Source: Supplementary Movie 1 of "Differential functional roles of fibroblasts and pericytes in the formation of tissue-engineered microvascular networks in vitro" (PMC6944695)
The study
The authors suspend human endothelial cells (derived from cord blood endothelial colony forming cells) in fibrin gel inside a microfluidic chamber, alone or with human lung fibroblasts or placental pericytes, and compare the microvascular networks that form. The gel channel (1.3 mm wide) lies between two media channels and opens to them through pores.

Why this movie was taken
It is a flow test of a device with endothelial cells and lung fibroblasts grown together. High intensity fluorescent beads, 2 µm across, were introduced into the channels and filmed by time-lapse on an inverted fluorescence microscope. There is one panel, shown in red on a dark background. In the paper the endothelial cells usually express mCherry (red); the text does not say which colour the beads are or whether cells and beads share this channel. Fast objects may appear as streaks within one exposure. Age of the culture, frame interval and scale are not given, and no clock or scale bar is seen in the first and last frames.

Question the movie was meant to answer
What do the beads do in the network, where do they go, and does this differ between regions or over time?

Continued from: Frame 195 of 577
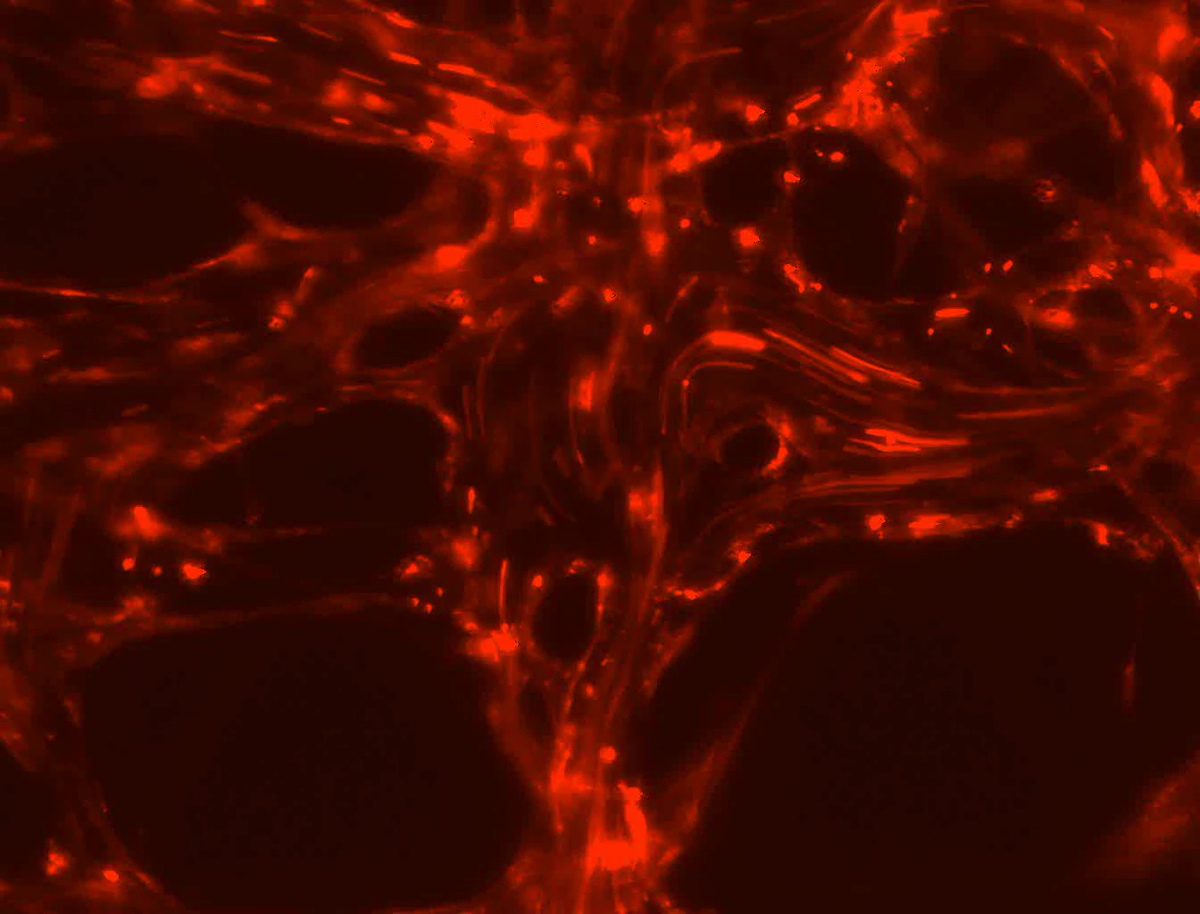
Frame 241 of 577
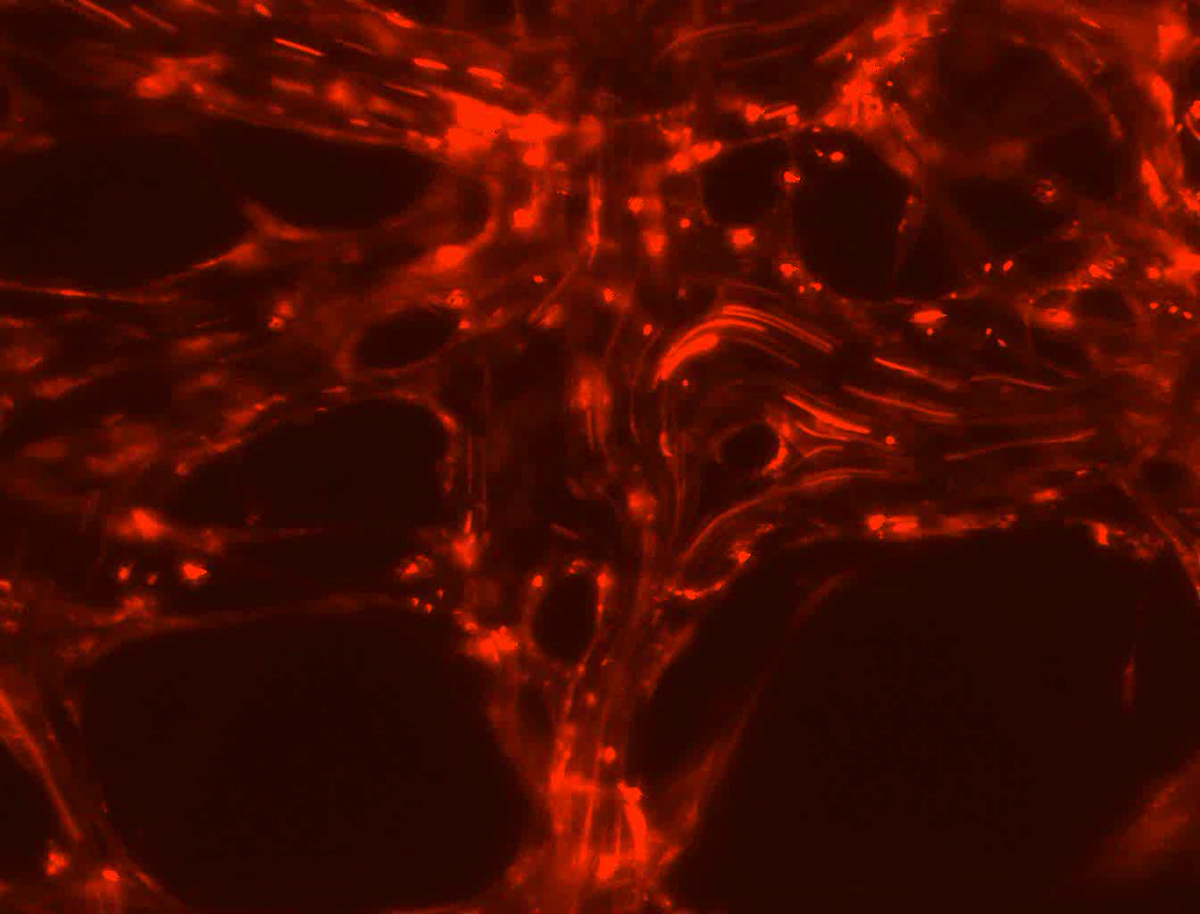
Flow in the right-hand branch splits at the upstream face of the small round island, showing directly how a gel pillar divides a perfused lumen. The loose group that was crossing mid-branch has reached it in one new exposure. Its upper streaks slope toward the route over the top, while shorter ones beside the island bend the other way, as expected where fluid slows and parts. Lower down, beads sweep beneath the island into the neck. The bright spot on that face stays put, perhaps beads caught in the slow zone.

The slow bright body starts round the bend, still advancing about half as far as its neighbours. Faster streaks now arch past on its outer side, so drag from the outer side wall, which I suggested earlier, looks less likely than a position near the lumen's floor or roof.

At the far left, a long streak appears beside the lower left island, supporting the second drainage path. The large islands remain free of moving beads.

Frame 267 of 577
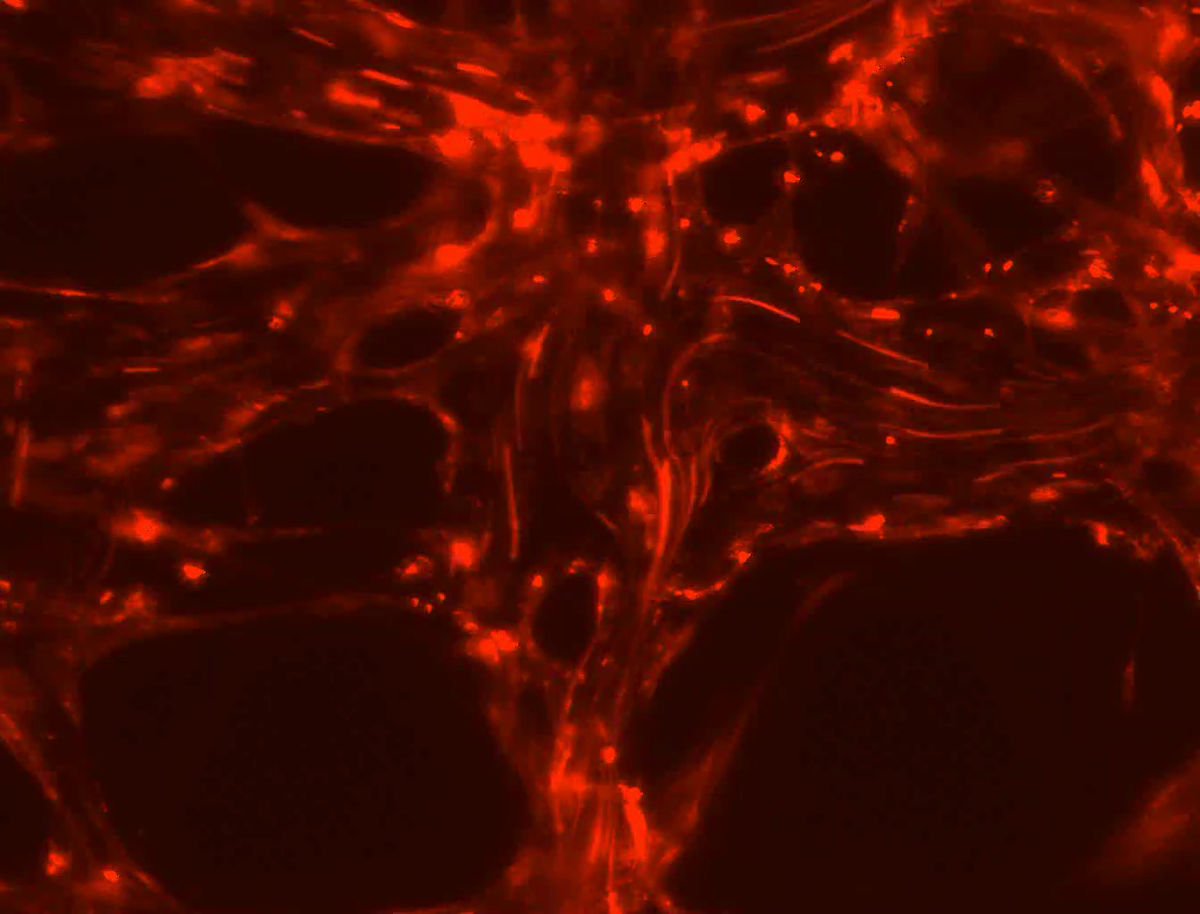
Beads that parted at the small round island are reunited in the neck, where converging lumens probably speed the flow. Two new exposures fall in this interval. In the first, much of the loose group rounds the island's upper face in nested arcs while the slow bright body clears the outer bend. In the second, both descend into the neck side by side, their once widely spaced paths squeezed together without visibly crossing.

The slow body's streak starts where its last one ended but is roughly half again as long, so it probably sped up, although overlapping beads could lengthen it. Narrowing and added inflow would explain this locally, without a change in driving pressure, because on the junction side a bead heading left of the small oval island covers similar distances in both exposures.

Fresh beads still enter from the right-hand branch. The bright body creeping along the lower wall slides across a fixed bright spot there and begins to emerge on the inward side, while the spot itself stays. The large islands remain free of moving beads.

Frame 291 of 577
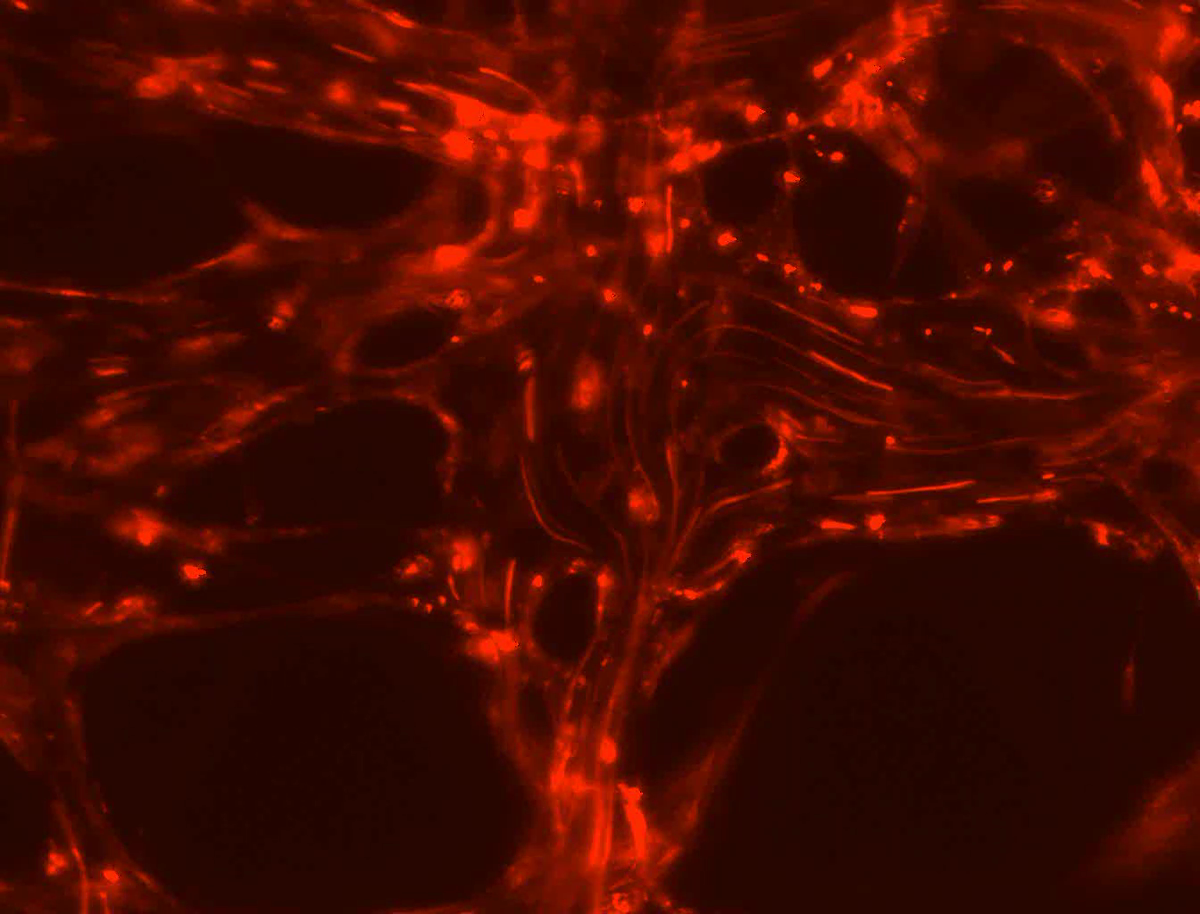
Flow from the upper junction divides at the small oval island, so this gel pillar splits the stream much as the small round island does. Two beads were descending one behind the other on its upstream side. In one new exposure, the leader continues down the left side with a much shorter streak, while the follower starts where its own last streak ended but bends right, over the island's top toward the neck. A small difference in starting position probably decided which lumen each entered, and the left passage probably carries slower flow.

The neck has passed its crowd of beads into the trunk, where bright streaks now lie, probably including the slow body. From the right-hand branch, another bead has swept beneath the round island.

Near the lower wall, a long streak passes just above the slow body, which has now moved clear of the fixed spot it was crossing. The fixed spot is retained material, whereas the body is simply travelling in slow fluid near the endothelium. The far-left vessel still drains downward, and the large islands show no moving beads.

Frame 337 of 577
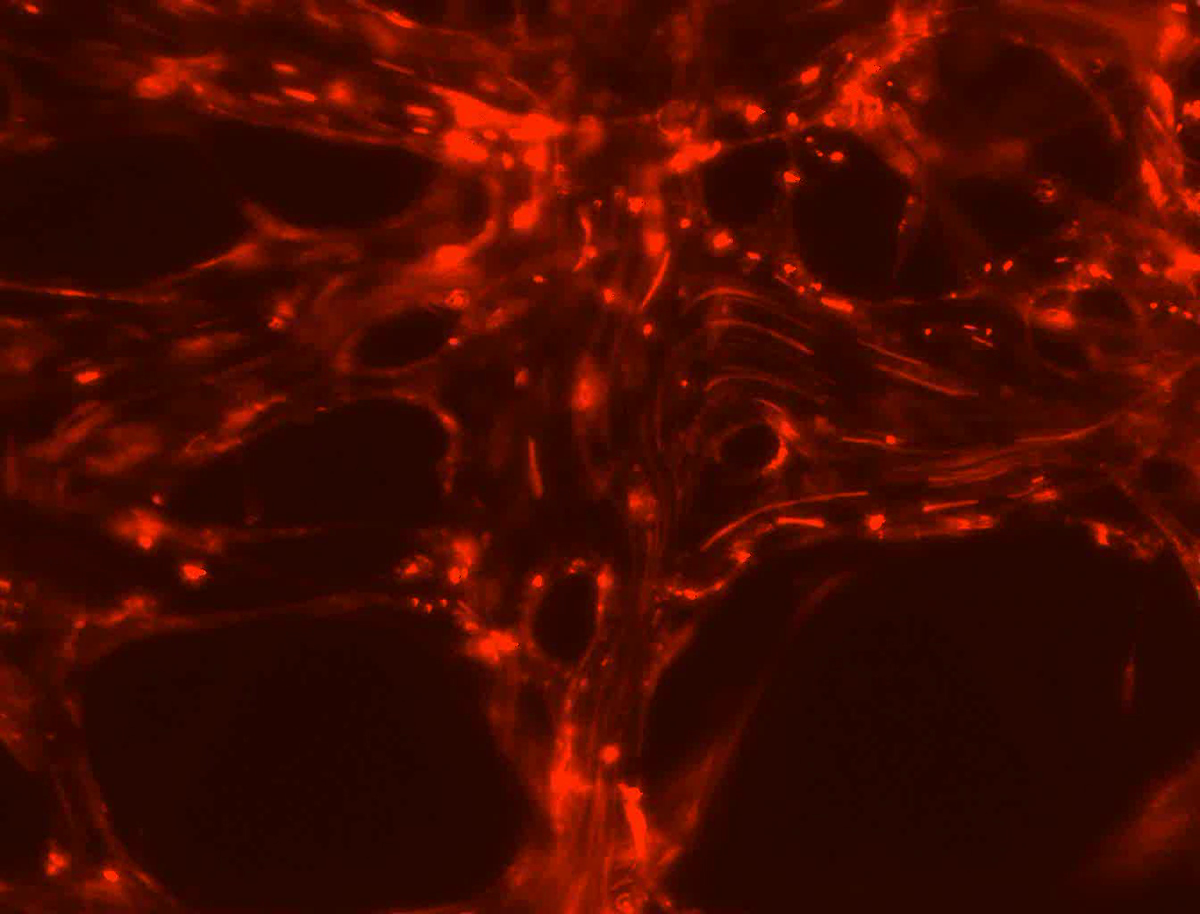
Flow along the lower side of the right-hand branch forms a clear speed gradient, fastest away from the wall. In one new exposure, the long mid-stream streak is replaced by a longer one that starts near its leading end and curves beneath the small round island, so that bead probably sped up toward the neck. Nearer the endothelium, the slow body that has passed the fixed spot advances only about a quarter as far, although it too is beginning to move faster.

Beads in the upper path move on into nested arcs over the island, with new ones behind, so both routes stay perfused. From the upper junction, two streaks continue downward where their last ones ended, at similar lengths, suggesting steady driving pressure.

The trunk has lost its bright moving streaks but kept its fixed bright spots, separating beads that passed through from retained material. The large islands show no moving beads.

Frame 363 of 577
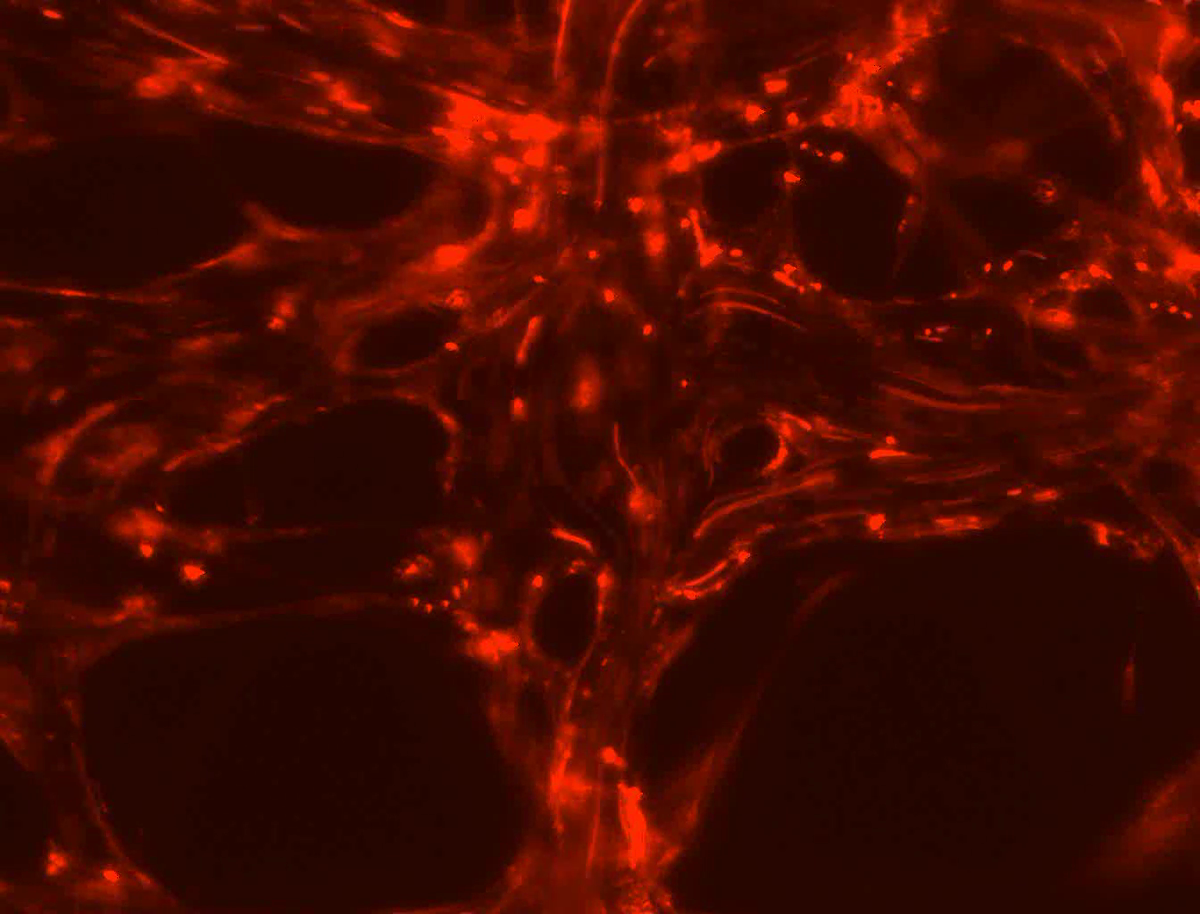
Medium from the upper junction speeds up as it joins the inflow from the right-hand branch. Across two new exposures one bead can be followed from the junction toward the neck: each streak starts where the last ended, and the second is about two-thirds longer than the first. The third looks shorter, but it runs into a fixed bright spot that may hide its end. Beads in the upper path from the right also advance steadily, and those that were arching over the small round island have swept down.

Material near walls is mobile too. The slow bead on the lower wall leaves longer streaks as it rounds into the neck. At the upper island, a body slides from the junction down the near border in two end-to-end steps and runs up against the clump, which is still creeping along the island's lower side; the two now touch.

At the small oval island, another bead turns right over the top, so that route is used repeatedly. Long streaks above the junction mark fast beads in the inlet vessel there. The large islands still exclude beads.

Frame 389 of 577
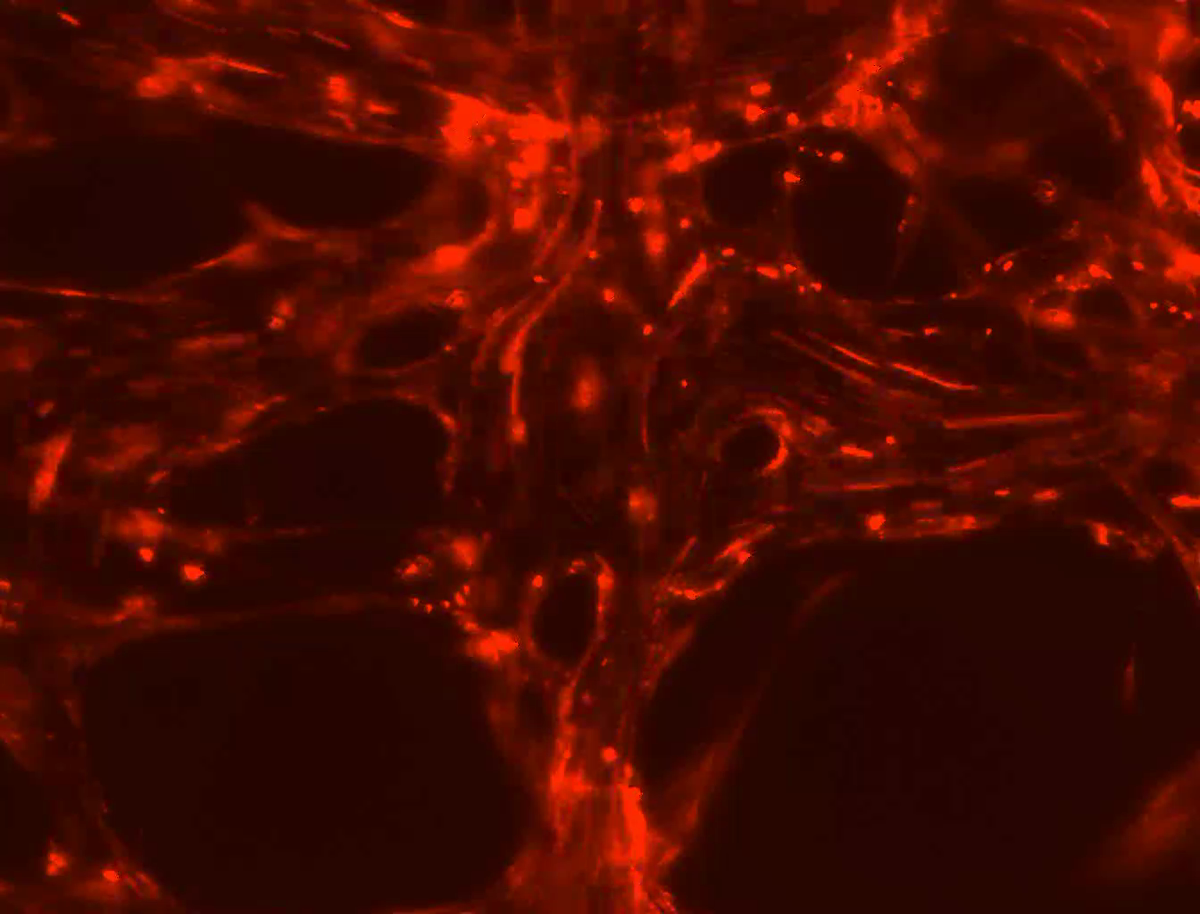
The vessel above the junction delivers fast beads into the centre. Both of its long streaks are now replaced by streaks that begin where they ended, run down through the junction and curve left of centre. The right-hand one appears to bend into the path toward the left side of the small oval island, where it probably merges with a slower bead's trail, so I can't compare their speeds. In the upper-left vessel another streak continues toward the junction at similar length, as expected with steady driving pressure.

The clump beside the upper island has left the place it had been creeping through. A streak now starts where it met the body that slid down to it and slants toward the centre, so the clump, perhaps together with that body, is being drawn from slow fluid by the wall into the stream. In the right-hand branch, upper-path beads sweep in a wide curve toward the junction with new ones behind them.

In the neck, the bead's streak has gone but the bright spot it met remains, so that spot is retained material. The large islands still show no moving beads.

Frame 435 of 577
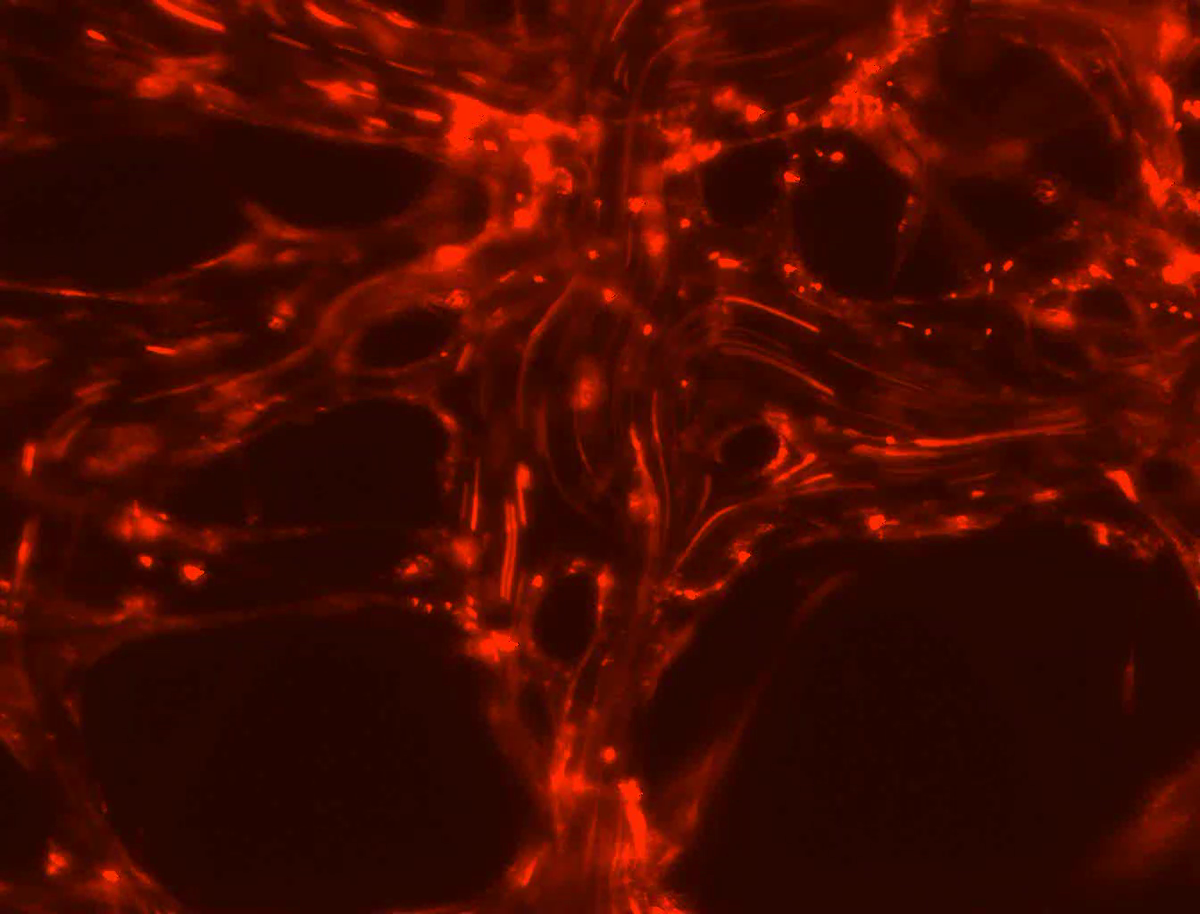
The slow material from beside the upper island has now been carried off by the faster central stream, where it speeds up. Two new exposures fall in this interval. In the first, its streak starts about where the last one ended and is roughly twice as long. In the second, it continues toward the neck past a fixed bright spot. This is the expected result of passing from a slow wall zone into faster flow.

Beads on the upper path from the right advance end to end at similar lengths, so driving pressure still looks steady. Beads heading for the small round island instead slow as they meet its upstream face: their streaks shorten by about half and fan out, many bending beneath it. Longer streaks beyond suggest they regain speed toward the neck.

The two inlet beads part at the junction. One turns into the left-hand branch and, in the second exposure, sweeps over the small left island and outward toward the far-left vessel. The other descends to the left of the small oval island with slower beads, apparently slowing there, which fits a lower-flow passage. The junction therefore supplies both drainage paths. More beads now arrive through the upper-left vessel. The large islands remain bead-free.

